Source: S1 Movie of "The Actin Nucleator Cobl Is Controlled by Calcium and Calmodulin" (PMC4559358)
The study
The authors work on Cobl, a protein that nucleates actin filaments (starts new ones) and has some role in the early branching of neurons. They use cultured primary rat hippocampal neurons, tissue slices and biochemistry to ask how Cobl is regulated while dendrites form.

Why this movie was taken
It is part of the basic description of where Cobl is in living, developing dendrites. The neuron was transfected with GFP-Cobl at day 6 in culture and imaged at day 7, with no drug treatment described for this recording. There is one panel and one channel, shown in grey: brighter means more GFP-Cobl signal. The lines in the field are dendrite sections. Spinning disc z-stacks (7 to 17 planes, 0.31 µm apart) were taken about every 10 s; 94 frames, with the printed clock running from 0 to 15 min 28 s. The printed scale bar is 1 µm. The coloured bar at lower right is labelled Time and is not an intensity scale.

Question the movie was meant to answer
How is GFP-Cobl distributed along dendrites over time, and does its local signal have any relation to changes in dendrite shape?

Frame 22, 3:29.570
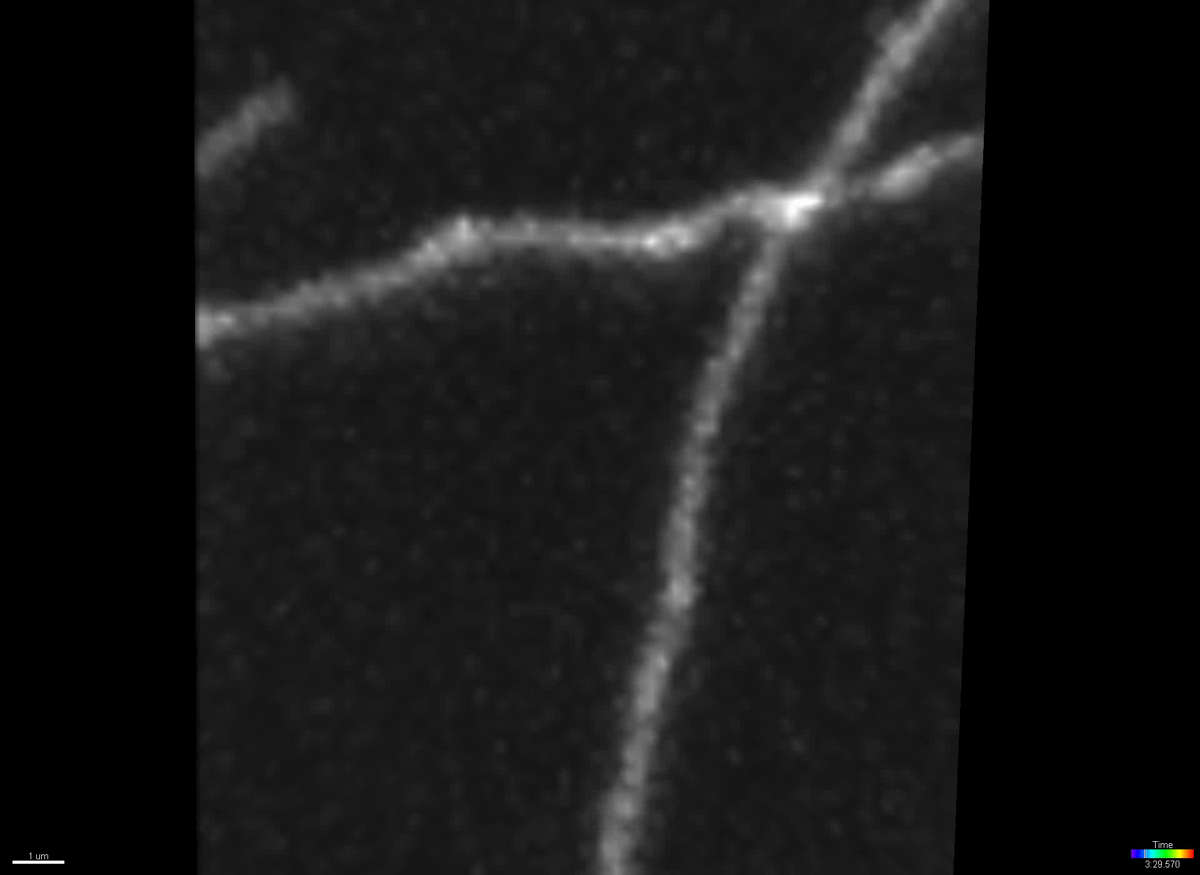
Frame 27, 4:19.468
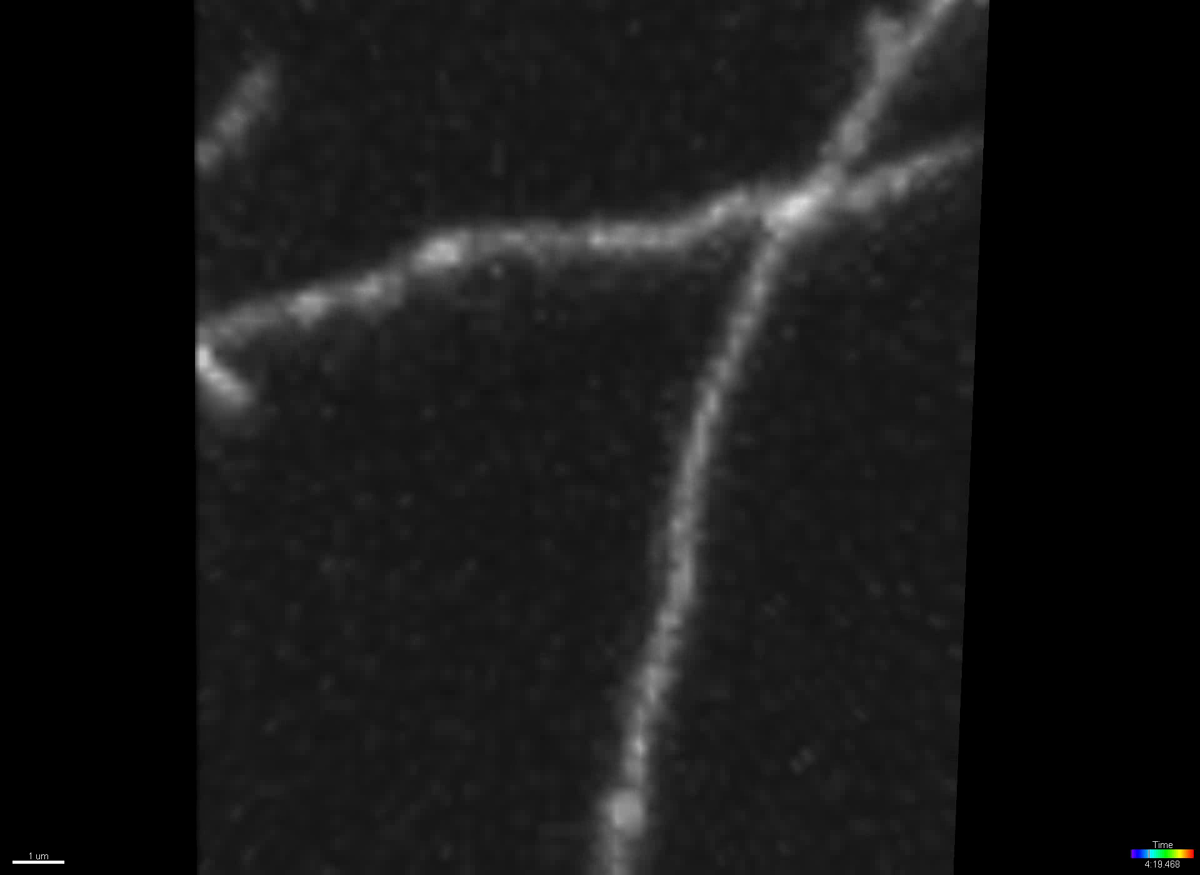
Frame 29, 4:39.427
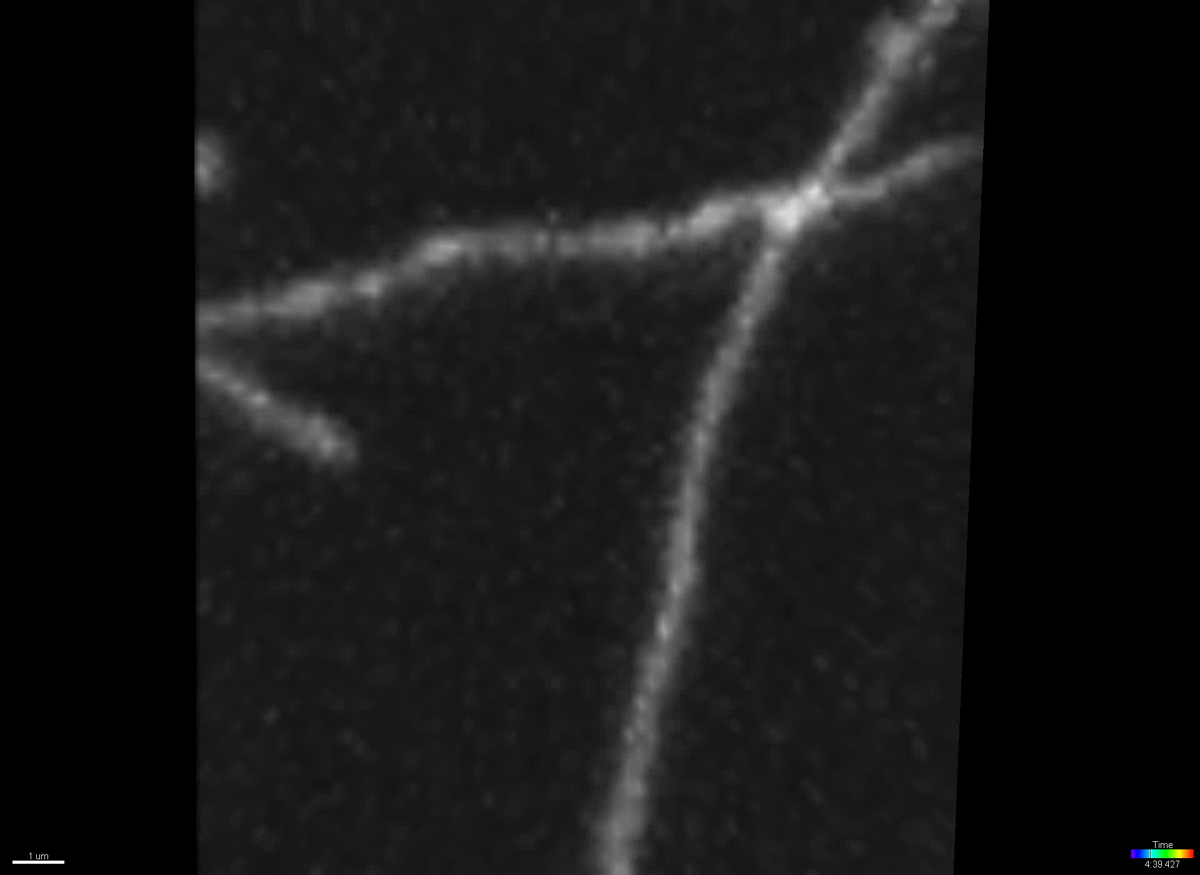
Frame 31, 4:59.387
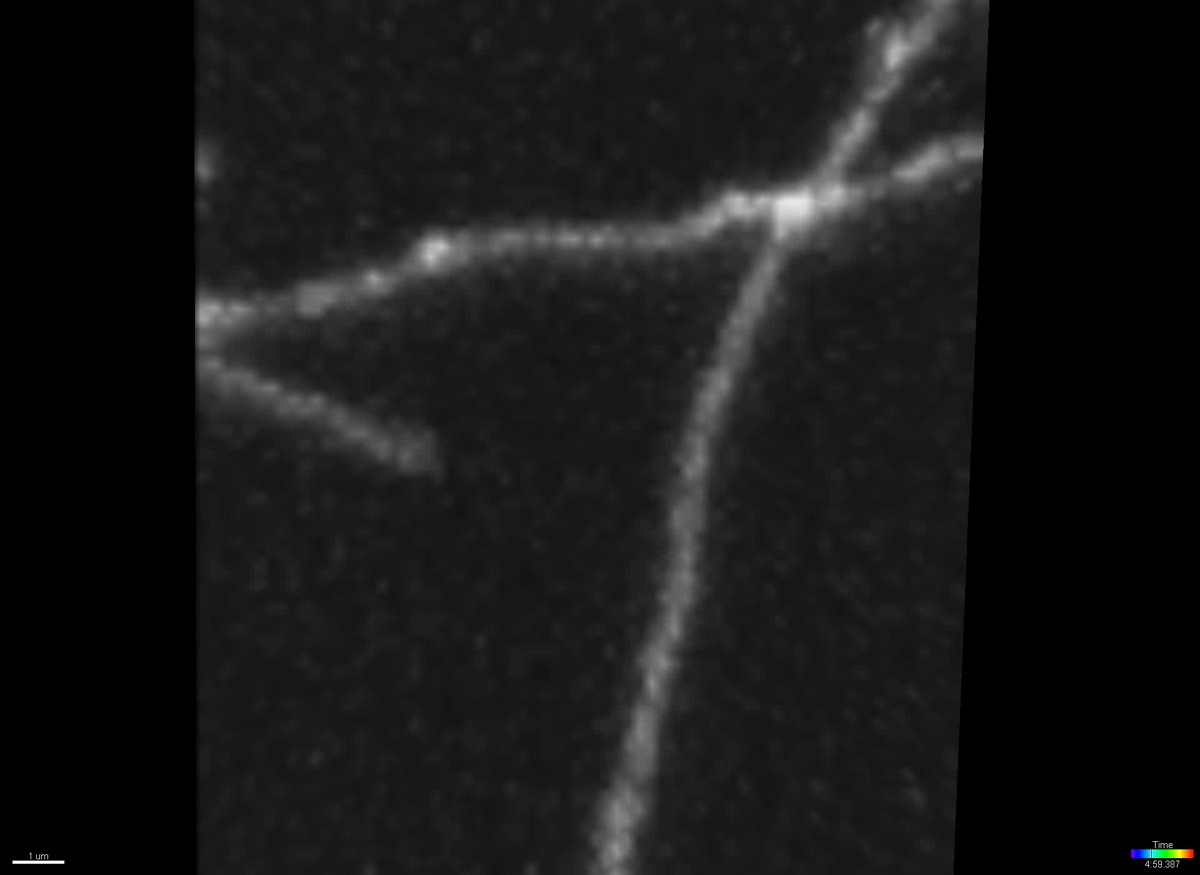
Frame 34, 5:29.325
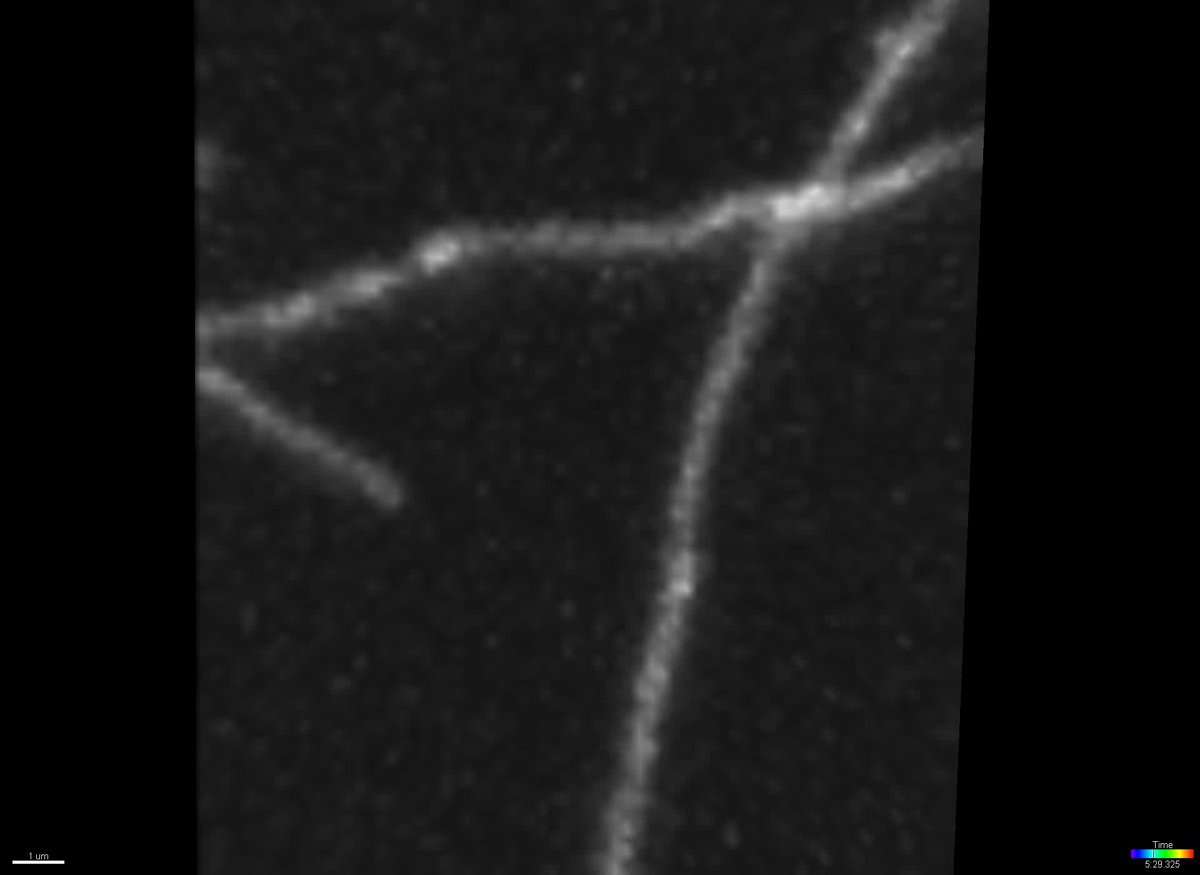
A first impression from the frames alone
A near-stationary GFP-Cobl patch sits at the bend for about four minutes, then becomes the exact launch site. The frames show a compact patch at the bend from frame 22, always within roughly half a micron, while patches elsewhere come and go. Before the launch it lies slightly closer to the field edge and more on the flank that will protrude (frames 43-44). A protrusion then emerges from it at frame 46. Its brightness was similar at earlier times when nothing happened. Inference: this looks like a primed but gated site, with Cobl present and a second signal needed. From other work, Cobl interacts with Ca2+/calmodulin and with syndapin I, so a calcium event or membrane anchoring could be that signal. A thicker patch of cytoplasm is the main alternative.

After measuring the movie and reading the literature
Cobl patch lingers, then slides to launch point
In one neuron, a bright spot of the actin-building protein Cobl lingered at a dendrite bend for almost four minutes and reached the place where a protrusion grew only about 40 seconds beforehand; the paper already shows Cobl gathering at this site before that protrusion.

Young dendrites repeatedly push out and withdraw thin protrusions. Was a Cobl patch that sat at one bend for four minutes a primed site awaiting a trigger? This movie cannot say: it records no calcium, actin or volume signal, and only two launches at the bend have a visible lead-up. The long dwell preceded one of them.

The patch is real. It is absent in frames 13-20, appears at frame 22 and stays 1.35 to 2.5 times brighter than the shaft until frame 45. Null windows average 0.99-1.23, and drift is below about a pixel. A protrusion then emerges within about 0.1 µm of the last patch position.

Two corrections follow. First, the patch moves: 1.0 µm overall, or 0.72 µm without the first frame. It averaged x=440 in frames 25-41 and reached 424 in frames 43-45, further than its slow drift predicts. Enrichment at the launch coordinate, x=419, was 1.06-1.65 in frames 34-41 and 1.78-2.51 in the last four frames. Second, the site was already in use: it carried a protrusion at frames 1-8, brightened when the second collapsed (2.7-fold, frame 55), and launched a third at frame 72. That third launch had no long dwell, only a rise to about 2 in frames 70-71.

The late rise therefore fits both launches, and S3 partly agrees. But the coordinate was chosen afterwards. With a looser threshold only 2 of 5 rises there precede a launch, and most rises a few tenths of a micron away precede nothing. S3 is weak if the base is placed at x=555. The rise is suggestive, not a proven predictor.

The simplest reading (inference) is a reusable node that holds Cobl between attempts. Published Cobl timing is tens of seconds (PMC8282341), and actin nodes outlast filopodia (PMC4381785). Calcium rises before Cobl in Fig 3B, which does not favour Cobl waiting for calcium, though Fig 1A shows actin sites that precede calcium. Soluble GFP is not enriched at launch sites, but in S4 a membrane marker is raised 1.7-fold where Cobl is raised 3.1-fold, so membrane or volume may contribute.

The paper arrows this very patch at 6:00-7:30 in Fig 1C and S1 Fig but skips 2:30-6:00. S13 Fig arrows a Cobl/syndapin site for over two minutes before its protrusion. What is left as new is one lifetime and one slide.

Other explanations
1. Primed site gated by a second signal such as Ca2+/CaM or syndapin (first reader), about 0.2. For: CaM gathers with Cobl at launch sites and blocking CaM cuts initiation to about 10% (Figs 3A, 4J); Fig 1A shows a pre-existing F-actin site, then Ca2+, then a protrusion. Against: no signal is recorded here; in Fig 3B Ca2+ rises before Cobl accumulates; the third launch needed no dwell. Untested, not refuted.

2. Thicker cytoplasm, folded membrane or an out-of-plane protrusion, about 0.18. For: in S4 the membrane marker is also raised at long-lived Cobl sites (site A green 3.08x, red 1.71x, correlation 0.78), and retraction brightens the bend. Against: Cobl exceeds the membrane marker; soluble GFP is not enriched at initiation sites (about 106%, Fig 1D); no in-plane widening.

3. Chance meeting of an independent, wandering patch with the launch, about 0.06. For: many bright runs beside the site lead to nothing. Against: the site is reused and the last-frame match is close.

4. Drift, focus or display artefact, under 0.02.

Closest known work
- PMC4559358 (source, opened) is nearest. Same: same movie, same patch, same launch, arrowed. Differs: no lifetime, no slide, no comparison of long with short patches.
- PMC8282341 (opened). Same: Cobl, Cobl-like, CaM and syndapin I accumulate about 75-100% above control before branch induction; Cobl-like and syndapin I do so before repeated attempts at one site; peaks tens of seconds before. Differs: only the last 60 s was scored.
- PMC4381785 (opened). Same: F-actin patches precede 89% of dendritic filopodia; nodes form before initiation and persist after collapse; ArhGAP44 is proposed to hold initiation back, so a gated patch is a published idea. Differs: F-actin and ArhGAP44, not Cobl.
- PMC4559444 (opened; commentary). Restates Cobl accumulation before actin patches.
- PMC11893792 (opened). Mitochondria at branch induction sites 60 s before; a different component.
Left as new: the roughly four-minute lifetime and last-minute slide of one Cobl patch.

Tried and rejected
- First ridge trace followed background after a wrong starting guess; redone.
- Box mass budget: too noisy, and it includes the left-hand branch. Not used.
- Brightness as predictor of launch: rejected (frames 33 and 39 match frame 45).
- Long dwell as a requirement: rejected by the third launch (1 of 2).
- Late rise as a specific predictor: 2 of 2 runs at x=419 above 1.75, but 2 of 5 above 1.5, and not specific at x=430-450. Claim narrowed.
- Drift as the cause of the slide: rejected by registration.
- Automatic protrusion-base finding in S3 was noisy; bases were placed by eye.
- First S4 measurement ran out of memory; rerun. S4 patch-to-launch timing was not scored.

